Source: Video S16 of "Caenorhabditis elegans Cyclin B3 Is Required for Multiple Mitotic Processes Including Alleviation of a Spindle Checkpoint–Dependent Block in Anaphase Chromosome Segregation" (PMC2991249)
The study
The authors deplete CYB-3, a B-type cyclin, by feeding worms bacteria that express cyb-3 double-stranded RNA, then film or stain their embryos to see how the first cell division is affected.

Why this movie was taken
It follows a spindle assembly checkpoint protein in a living one-cell embryo from a cyb-3(RNAi) mother (strain OD110). Green is GFP::MDF-2, the worm version of Mad2, a checkpoint protein known from earlier work to be recruited to chromosomes not attached to the spindle. The strain also carries mCherry::histone H2B, which marks chromosomes, but only the GFP channel is shown here; a companion movie shows both channels, and others show control embryos. Single panel, spinning disk confocal, 60x lens. The methods give 30 s between images and z-sections of 1 µm for live imaging; no clock or scale bar is visible in the frames supplied.

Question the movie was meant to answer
Where is GFP::MDF-2 in an embryo lacking CYB-3, and does its location or brightness change during the first division?

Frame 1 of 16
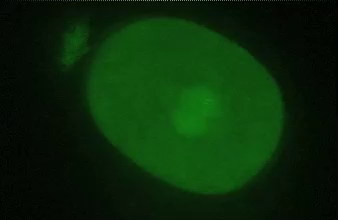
This is a one-cell C. elegans embryo, in which maternally loaded protein runs the first division. Normally the egg and sperm pronuclei meet, move to the cell centre and rotate with their centrosomes. Their envelopes then break down and microtubules capture the holocentric chromosomes, whose kinetochores run along their length. In other work, unattached kinetochores recruit Mad2/MDF-2, which helps form an inhibitor of APC/C–Cdc20 and so delays anaphase. Cyclin B–CDK drives mitotic entry and chromosome and spindle assembly. The experiment asks whether, with CYB-3 depleted, chromosomes fail to satisfy this checkpoint and gather MDF-2, and whether they ever lose it.

The embryo now appears to be in prophase, with two pronuclei pressed together near the cell centre. GFP::MDF-2 is concentrated in two adjoining rounded areas and fills the cytoplasm at a lower level. This fits a nuclear pool held within pronuclei that are still largely intact, although without the histone channel I cannot rule out early envelope breakdown. MDF-2 forms no distinct bright focus or plate within them, so this frame gives no clear evidence of recruitment to chromosomes. This diffuse state is the baseline for what follows. The faint patch outside the cell may be a polar body, which would put the anterior on that side.

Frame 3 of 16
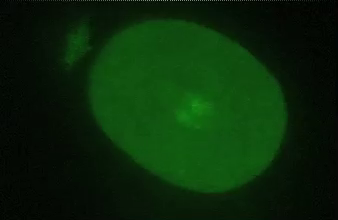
The embryo is probably passing through nuclear envelope breakdown into prometaphase, and MDF-2 is shifting from a diffuse nuclear pool to discrete structures. The two rounded pools lose their smooth outlines and shrink to a smaller, uneven patch, as expected if the envelopes become leaky and soluble MDF-2 mixes into the cytoplasm. MDF-2 first brightens as an arc along the outer edge of one pronucleus, then appears in a few clumps near the cell centre.

The arc could be MDF-2 on condensed chromosomes lying against the envelope, or at the nuclear rim, where Mad1 and Mad2 sit at pores in other cells. The later clumps fit better with recruitment to unattached kinetochores, although this channel cannot confirm that they coincide with chromosomes. The clumps do not form a single plate, so the chromosomes they may mark are probably not yet aligned. Early recruitment alone does not show a lasting attachment failure; whether MDF-2 persists there will be more telling.

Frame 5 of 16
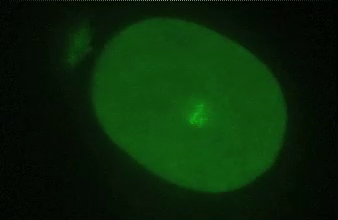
MDF-2 is becoming concentrated on a compact structure, probably kinetochores of condensed chromosomes being drawn together as the spindle forms. The separate, hazy clumps first merge into a brighter, angular mass, then tighten into a smaller cluster with bright strands and specks. The soft glow of the former pronuclei shrinks to a faint halo, as expected if soluble MDF-2 disperses while a bound fraction remains.

The brightest parts rise from about half to about 0.8 of the cytoplasmic level above their surroundings, yet the total MDF-2 held in the region hardly changes. The main change is therefore concentration: labelled chromosomes pack together, and any new binding to unattached kinetochores is roughly balanced by soluble protein leaving. The cluster lies roughly across the embryo's long axis, suggesting chromosomes gathering toward a plate, yet it stays ragged, so alignment is not established. In other work, kinetochores lose Mad2 as microtubules attach; here MDF-2 has not left, so checkpoint signalling is plausible. How long it stays will show whether attachment is merely incomplete or lastingly defective.

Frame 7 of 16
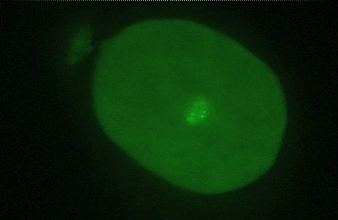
The embryo appears to remain in a prometaphase-like state, with MDF-2 still held on what are probably kinetochores that have not made stable microtubule attachments. The cluster first becomes a fuller, grainy oval and then shows separate bright specks, several of them along the side facing the presumed posterior, within a softer glow. It neither fades into the cytoplasm nor splits into two masses, so there is no sign of anaphase.

The specks could be parts of individual kinetochores that keep recruiting MDF-2 while neighbouring stretches bind less. Chromosomes turning or shifting in the focal plane could look similar. The surrounding glow may be MDF-2 exchanging locally around the chromosomes or spindle. The oval keeps its long side nearly square to the embryo's long axis but is not a thin plate. It could be chromosomes still congressing, or a plate forming at a tilt to the focal plane, so its slight broadening does not mean that alignment is failing. Continued MDF-2 binding fits an unsatisfied checkpoint, though this channel does not measure APC/C inhibition.

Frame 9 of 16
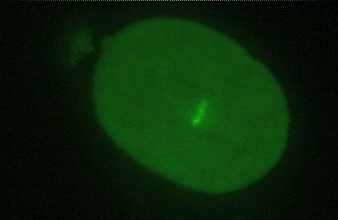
The chromosomes appear to have been drawn into a metaphase-like plate, yet they still hold MDF-2. The grainy oval collapses into a slanted bar within one frame, then becomes a straighter, narrower band lying almost square across the embryo's long axis. The earlier oval may have been this plate, still forming or seen at a tilt.

This suggests that microtubules can position the chromosomes, which argues against a complete loss of spindle contact. Alignment does not guarantee correct attachment, however. Side-on microtubule contacts and motors can gather chromosomes before stable end-on attachments form, and such kinetochores could keep recruiting MDF-2. Slow MDF-2 removal after attachment is another possibility. In this study's control embryo the aligned chromosomes keep only a faint MDF-2 haze, about 0.2 of the cytoplasmic level, against about 0.9 here. MDF-2 retention on the plate is therefore abnormal and supports continued checkpoint signalling.

The plate remains single, with no sign of anaphase. The cortex is beginning to stir, though: a small bleb rises near the presumed polar body, and a slight dent appears on one side of the posterior half. In other work, cortical contractility in two-cell embryos starts around anaphase (PMC13104992), so mitotic exit may be beginning at the cortex. This is only a weak sign so far.

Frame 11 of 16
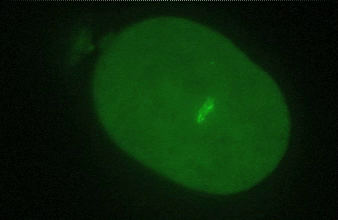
The chromosomes remain together in one mass that holds MDF-2, with no sign of anaphase, while the cortex shows the first hint of furrowing. The narrow band opens into a broad, grainy oval and then returns to a bar across the embryo's long axis. A change this quick and reversible fits a disc-shaped plate tipping as the spindle rocks, seen first obliquely, then edge-on. This supports the tilted-plate reading of the earlier oval, although brief loosening of alignment is also possible.

MDF-2 stays bright in every view, with specks along the bar, so it probably still marks kinetochores lacking stable end-on attachment, or is failing to be removed from attached ones. If frames are 30 s apart, about four minutes have passed since probable envelope breakdown. In other work, normal one-cell embryos begin anaphase after roughly two to three and a half minutes (PMC3411242, PMC5818066), and this study's control embryo takes about two to two and a half. Anaphase is therefore late, but this channel cannot show whether the checkpoint causes the delay.

The shallow dent on one side of the posterior half persists and the bleb near the presumed polar body remains, so the cortex is not fully quiet. This is much less than a furrow, but it makes a complete mitotic arrest less certain.

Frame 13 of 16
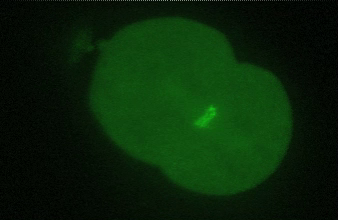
The embryo is now starting cytokinesis while its chromosomes apparently remain unseparated. A furrow cuts in from both sides and deepens over the interval, faster on one side, where the earlier shallow dent lay. MDF-2 still marks a single ragged mass beside the furrow plane, slightly toward the presumed posterior. It broadens into a strand-filled oval and narrows again, without forming two sets moving apart.

In other work, furrowing depends on falling CDK1 activity, with spindle signals activating RhoA and an actomyosin ring. The cytoplasm has therefore probably begun mitotic exit, uncoupled from chromosome separation. Exit is still late: the furrow appears about two minutes later than in this study's control embryo, counted from the same prophase state at 30 s per frame. The embryonic checkpoint typically delays exit rather than blocking it indefinitely, so persistent MDF-2 and furrowing can coexist. MDF-2 retention fits continued checkpoint signalling at kinetochores, but faulty attachment, failed MDF-2 removal or a direct need for CYB-3 in sister separation remain possible.

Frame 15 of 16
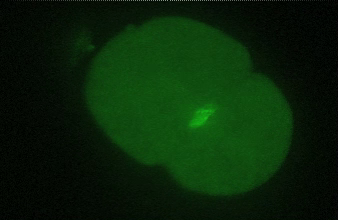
The furrow's outline stops deepening while the chromosomes apparently stay together. The neck between its two notches keeps the same width: the notches sharpen, the anterior cortex bulges outward beside them, and one notch shifts toward the presumed posterior before the interval ends. Actomyosin is probably still contracting and shifting cytoplasm toward the anterior half. This is a pause at the surface, not proof that the ring has stalled. In this study's control embryo the surface notches also stay shallow while daughter nuclei re-form, so the ring itself may be narrowing where this marker does not show it.

In other work, one-cell embryos lacking the midzone regulator centralspindlin can still furrow, because asters position a second, often incomplete, furrow (PMC9799973). Without chromosome separation the midzone here may be weak, and such an aster-driven furrow is one plausible source of what is seen.

MDF-2 stays strong on one mass about six minutes after probable envelope breakdown, if frames are 30 s apart. The mass narrows to a bar with paired strands at one end, then widens and looks more evenly filled. The strands could be sister kinetochore lines, but they never move apart, so they are not evidence of anaphase. The filling probably reflects plate tilt or focus; chromosome decondensation or early MDF-2 import into a re-forming nucleus is less certain, as no rounded nucleus appears.

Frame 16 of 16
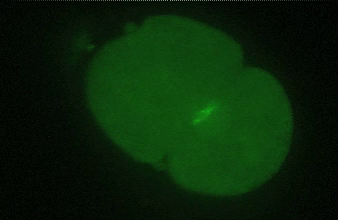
The furrow sharpens into clefts while the chromosomes apparently stay in one mass, so mitotic exit and sister separation remain uncoupled. The neck between the clefts is no narrower than before, but a dimmer line reaches inward from one of them and the other opens into a small gap. The membranes are therefore probably folding farther in. The outline does not show how far the ring has closed, and completion is not shown. Small bulges beside one cleft and on the anterior surface are probably cortical blebs, pushed out as actomyosin contraction raises pressure.

MDF-2 remains on a narrow, stranded bar but is about a quarter dimmer, relative to the cytoplasm, than in the frame before. The cytoplasm itself hardly fades, so bleaching does not explain the drop. Edge-on tilting should concentrate the signal, so some MDF-2 may be leaving as CDK activity falls or attachments mature. A focus shift could still contribute, and one frame cannot establish a trend. The narrow bar makes decondensation less likely.

Overall, MDF-2 moves from a nuclear pool to probable kinetochores and persists there through furrowing, with no visible anaphase. This supports prolonged checkpoint signalling, but does not show whether the checkpoint alone prevents separation or CYB-3 is also needed more directly.

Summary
In a dividing embryo, kinetochores without proper microtubule attachment recruit Mad2/MDF-2, which helps restrain APC/C and so delays anaphase. Times assume 30 s per frame. At 0 min (frame 1), MDF-2 fills two adjoining pronuclei. By about 1 min (frame 3) this pool breaks up, probably as the envelopes become leaky, and by 2 min (frame 5) MDF-2 concentrates in a ragged cluster on the chromosomes, probably at kinetochores. By 4 min (frame 9) the cluster is a plate-like bar, so microtubules can probably gather the chromosomes, yet MDF-2 stays bound. The plate then appears to tip back and forth without splitting. A small anterior bleb and a slight one-sided dent appear from about 3.5 min (frame 8). A clear two-sided furrow forms at 5.5 min (frame 12), about two minutes later than in the study's control embryo counted from matching prophase, and deepens to 6 min (frame 13). After that the outline of the neck hardly narrows, though the clefts sharpen by 7.5 min (frame 16). MDF-2 is still on one mass. The cytoplasm and cortex have therefore probably begun mitotic exit, while the chromosomes appear unseparated. Completion of cytokinesis is not shown.

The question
In this CYB-3-depleted embryo, GFP::MDF-2 moves from the pronuclei (frame 1) to the chromosomes, probably their kinetochores (frames 3–5), and stays on a plate-like mass through furrowing (frames 9–16). Its total local signal falls by nearly half between frames 1 and 3, as the nuclear pool disperses, and then changes little overall. Its peak rises as the protein concentrates, from about 0.5 of the cytoplasmic level (frame 1) to about 0.8 (frame 5) and 1.0–1.1 (frames 12–15), then drops to about 0.8 in frame 16. Bleaching does not explain that last drop, but one frame is not a trend. In the control embryo, MDF-2 fills the pronuclei just as strongly but leaves only a faint haze at metaphase (about 0.2) and fades further through anaphase. The companion movie shows this same embryo with histone: MDF-2 coincides with one chromosome mass from frame 4 onward, and the mass never splits. So location and persistence are clear and abnormal, at least for one embryo of each kind. Persistence supports continued checkpoint signalling without proving that it blocks anaphase. In the study's movie of an embryo depleted of both CYB-3 and the checkpoint protein MDF-1, the chromosomes do separate, which favours the checkpoint as part of the cause.

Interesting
1. The furrow closes in around an apparently undivided chromosome mass lying near its plane (frames 12–16). Cortical exit may be uncoupled from sister separation, which could trap chromatin in the cleavage plane. I am confident of the geometry, less so of the cause; another cyb-3(RNAi) movie of the study also shows furrowing around a single plate. Test: follow histone, securin and a CDK1-activity sensor to completion, with and without MDF-2 depletion.

2. MDF-2 forms roughly parallel strands on an aligned plate (frames 12–14). These could be the two sister kinetochore faces, aligned but either lacking stable end-on attachment or unable to shed MDF-2. Confidence is moderate to low. Test: co-image a kinetochore protein and tubulin at high resolution, assay cold-stable microtubules, and measure dynein-dependent MDF-2 removal.

3. The mass alternates between bar and oval and changes tilt (frames 7–16), and the chromatin broadens with MDF-2 in the broadest views (frames 7, 10 and 15), so cortical forces may still rock the spindle without anaphase. Confidence is low, since focus drift could contribute. Test: track centrosomes in three dimensions, with and without GPR-1/2 depletion.

